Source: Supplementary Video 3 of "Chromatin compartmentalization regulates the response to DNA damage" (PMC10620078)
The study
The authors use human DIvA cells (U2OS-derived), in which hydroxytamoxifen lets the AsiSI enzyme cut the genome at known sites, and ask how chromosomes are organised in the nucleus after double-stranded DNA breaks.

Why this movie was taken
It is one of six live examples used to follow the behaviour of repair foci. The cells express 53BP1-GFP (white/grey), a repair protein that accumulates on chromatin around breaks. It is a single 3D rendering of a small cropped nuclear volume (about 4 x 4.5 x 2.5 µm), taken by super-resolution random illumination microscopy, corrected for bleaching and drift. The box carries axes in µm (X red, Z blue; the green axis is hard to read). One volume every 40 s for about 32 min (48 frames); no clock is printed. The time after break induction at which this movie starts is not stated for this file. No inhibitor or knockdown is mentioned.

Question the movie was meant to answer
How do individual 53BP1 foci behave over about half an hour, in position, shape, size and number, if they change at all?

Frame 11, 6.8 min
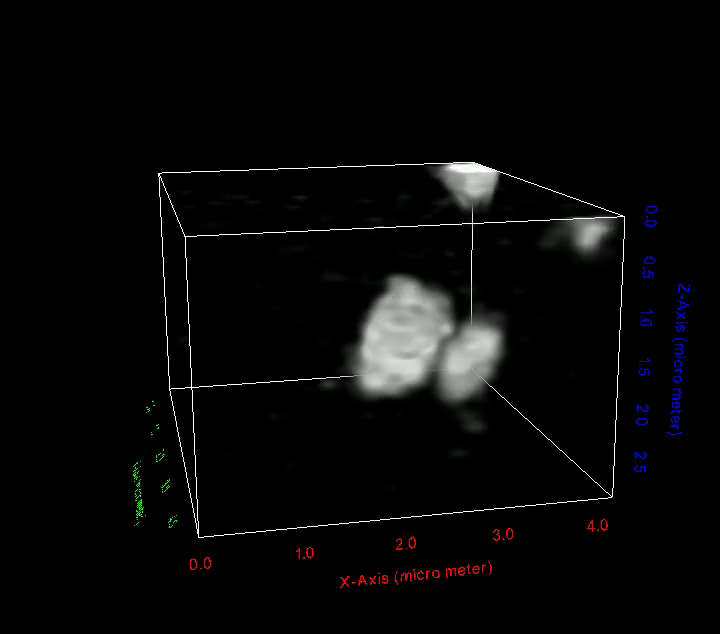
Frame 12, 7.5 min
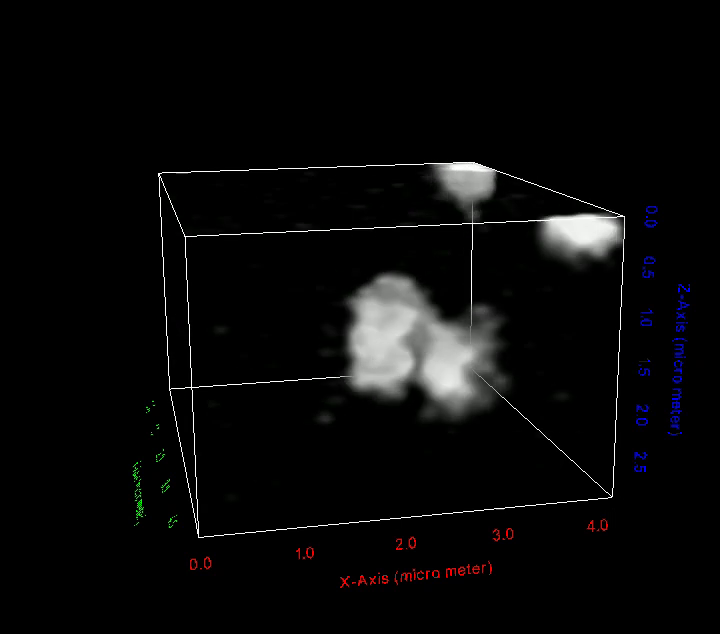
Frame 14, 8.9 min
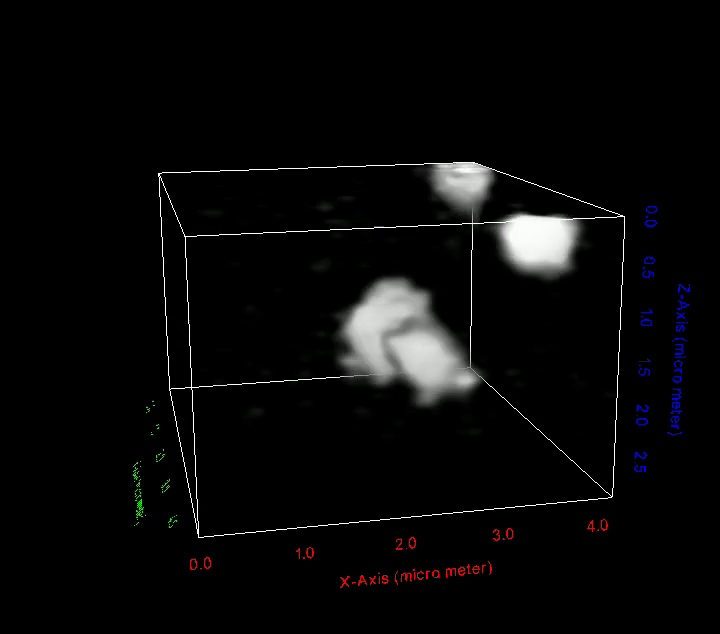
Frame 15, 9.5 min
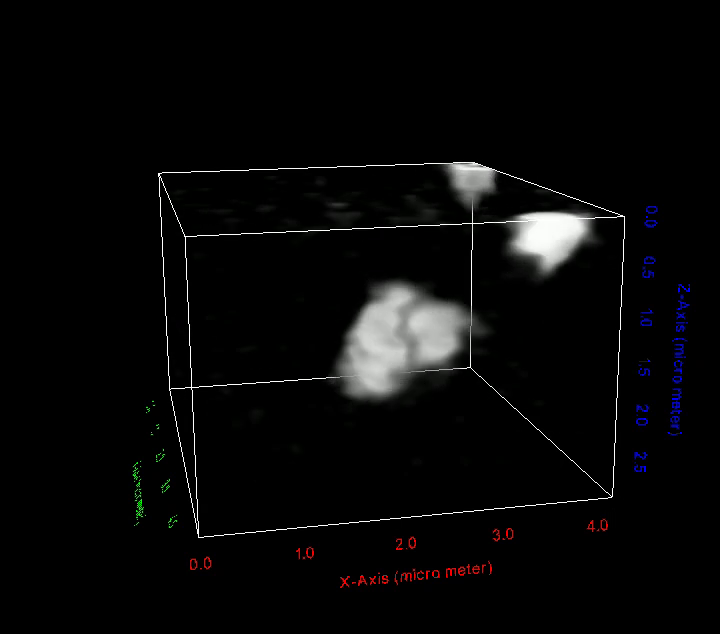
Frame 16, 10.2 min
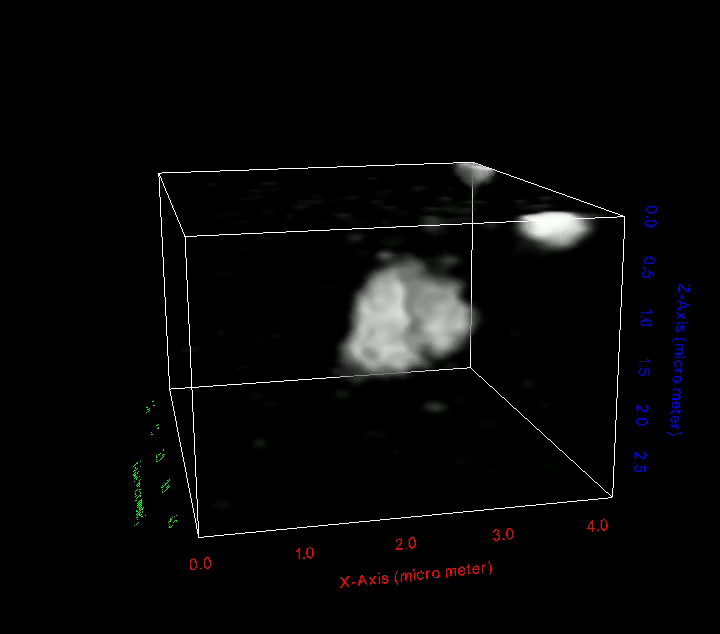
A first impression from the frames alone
Two touching 53BP1 domains reshape for minutes but keep or regain a thin 53BP1-poor seam. Seen: the seam is clear at 6.8, 8.2-9.5, 12.3 and 13.6 min, and partly bridged at 7.5, 10.2 and 10.9 min, while both lobes change outline every 40 s. Known: 53BP1 assemblies are reported as liquid-like, and simple drops of that kind would be expected to round up together. Inference: the coats adhere while the chromatin cores stay separate, as in a flocculated gel. Caution: the seam is grey rather than black and often follows the third body's outline, so a dim halo of a front body covering a body behind could produce it in this rendering.

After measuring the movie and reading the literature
Touching repair spots show a dark dividing line
In one pair of 53BP1 repair clumps in one movie, a dim line divides them in all 11 frames of a seven-minute contact, but the see-through rendering could draw such a line where one clump sits in front of another, so it does not show that they stay separate.

When two patches of damaged chromatin meet, do their 53BP1 coats become one? The tests that would decide it, raw slices across the contact or a second colour, cannot be run on this file. What follows concerns one pair in one movie.

A third body enters from the right and meets the main domain at 6.8 min. A dim line then divides them in 11 of 11 frames, 11-21. It is 0.59-0.85 as bright as the dimmer lobe and about 95-145 nm wide (my scale reading), near the stated 115 nm resolution. It is bridged in places in 5 of the 11 frames and is gone or lost in texture by 14.3-17.7 min as the assembly shrinks and dims. Before contact the same test finds no split in 7 of 10 frames, and in two more it finds only a side tail. But it finds equally deep valleys in frames 22-26, 32 and 36. So the line is there, while its depth alone is not special.

What it means is open. The view is a translucent projection. The right-hand body looks nearly white where the box wall cuts it and uncut bodies grey, as if dim shells hide bright cores; yet the cut top body is not bright. In a simple simulation matched to the first ratio, one ball in front of another draws a narrow line even when the two are fused in depth (0.69-0.78, 120-140 nm). That is close to what is measured. The boundary wraps the right-hand body in 9 of 11 frames, strongly in four. Against this, two frames bow the other way, and the profile is more symmetric than a simulated rim. Side-by-side balls with almost no gap are not excluded for the deeper frames. A real cleft remains possible. 'Coats adhere, cores stay separate' is untested, since one colour shows no cores.

Other pairs do not repeat it cleanly: 0 of 3 measured show a seven-minute conforming seam. In Video 6 the valley goes in 40-80 s and the product stays elongated. In Video 4 it mostly fades, with some later deep frames. In Video 5 the pair joins, then a narrow seam or gap is found in 9 of 10 frames 41-50, probably partial parting.

The paper already cites Videos 3-6 for slow fusion without a spherical homogeneous product, and infers polymer-polymer phase separation from half-FRAP and capillary velocity. The seam is not mentioned in what I read. Subcompartments in shape-changing 53BP1 foci are also known. What is left is a confirmed image detail, one instance of reported behaviour, with its cause undecided.

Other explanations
Real 53BP1-poor cleft between adherent domains, about 28%. For: nearly straight, symmetric seam at frames 17, 18, 20, 21; side-by-side balls with 0-30 nm gap simulate to 0.34-0.67 and 140-180 nm (k=1-2), not excluded for the deeper frames; Video 5 has a long-lived seam or gap. Against: at the resolution limit, bridged in 5 of 11 frames, gone by frames 22-27; shallow narrow seams at frames 16 and 18 (0.82-0.86, 10-12.5 px) do not match overlapping balls side by side (0.80-0.83 only at 220-260 nm).
Unfused bodies passing at different depths: about 15 of the 60% above. For: simulation 0.49-0.58 suits frame 11. Against: shallower later seams; they move together for seven minutes.
Texture or sub-lobes inside one focus: about 8%. For: equally deep valleys in frames 22-26, 32 and 36. Against: two bodies are seen to meet at frames 10-11; 7 of 10 earlier frames have no split.
Z-slice banding: about 2%; wrong orientation.
Other, about 2%. Slow liquid fusion is not excluded by the seam itself; the paper's half-FRAP and capillary velocity argue against it.

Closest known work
Nearest: PMC10620078 (source, opened in passages and figures): same movie; slow, non-round, inhomogeneous fusion already reported. Left as new: only the description of a thin line in one pair, its cause untested.
PMC12461648 (opened in passages): live 60 nm SIM and FRAP; shape-changing amorphous 53BP1 foci contain subcompartments. Same: internal subdivision of mobile foci. Differs: no seam between two meeting foci in the passages read; other damage.
PMC9340495 (opened in passages): 53BP1/BRCA1 subcompartments within one focus, immunofluorescence; no meeting of two foci in the passages read.
Not opened, search openings only: PMC5240115 (about 129 nm nanostructures in foci by STED), PMC9300671 (bridging and coated-polymer simulations), PMC8766474 (53BP1 liquid phase separation at heterochromatin).

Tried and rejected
Scripts failed on an empty crop and an empty boundary (after the main-movie part); redone in checks. Cap crops in checks missed the bodies (24 read box lines) and are discarded; corrected in a check. High-opacity simulations (k of 4 or more) do not match cut/uncut brightness, and the k=32 runs found no valley at all; not used. k=3 gives an uncut brightness (0.59) too low for the match. Occlusion of the box edge as a halo test: nothing seen outside visible bodies, by eye only. Curvature as proof of depth order: rejected, as 2 of 11 frames bow the other way. Valley depth alone as proof of a seam: rejected, as frames 22-26, 32 and 36 give similar depths. Eight literature searches found no named seam between fusing 53BP1 foci; that covers titles, abstracts and the passages opened only.

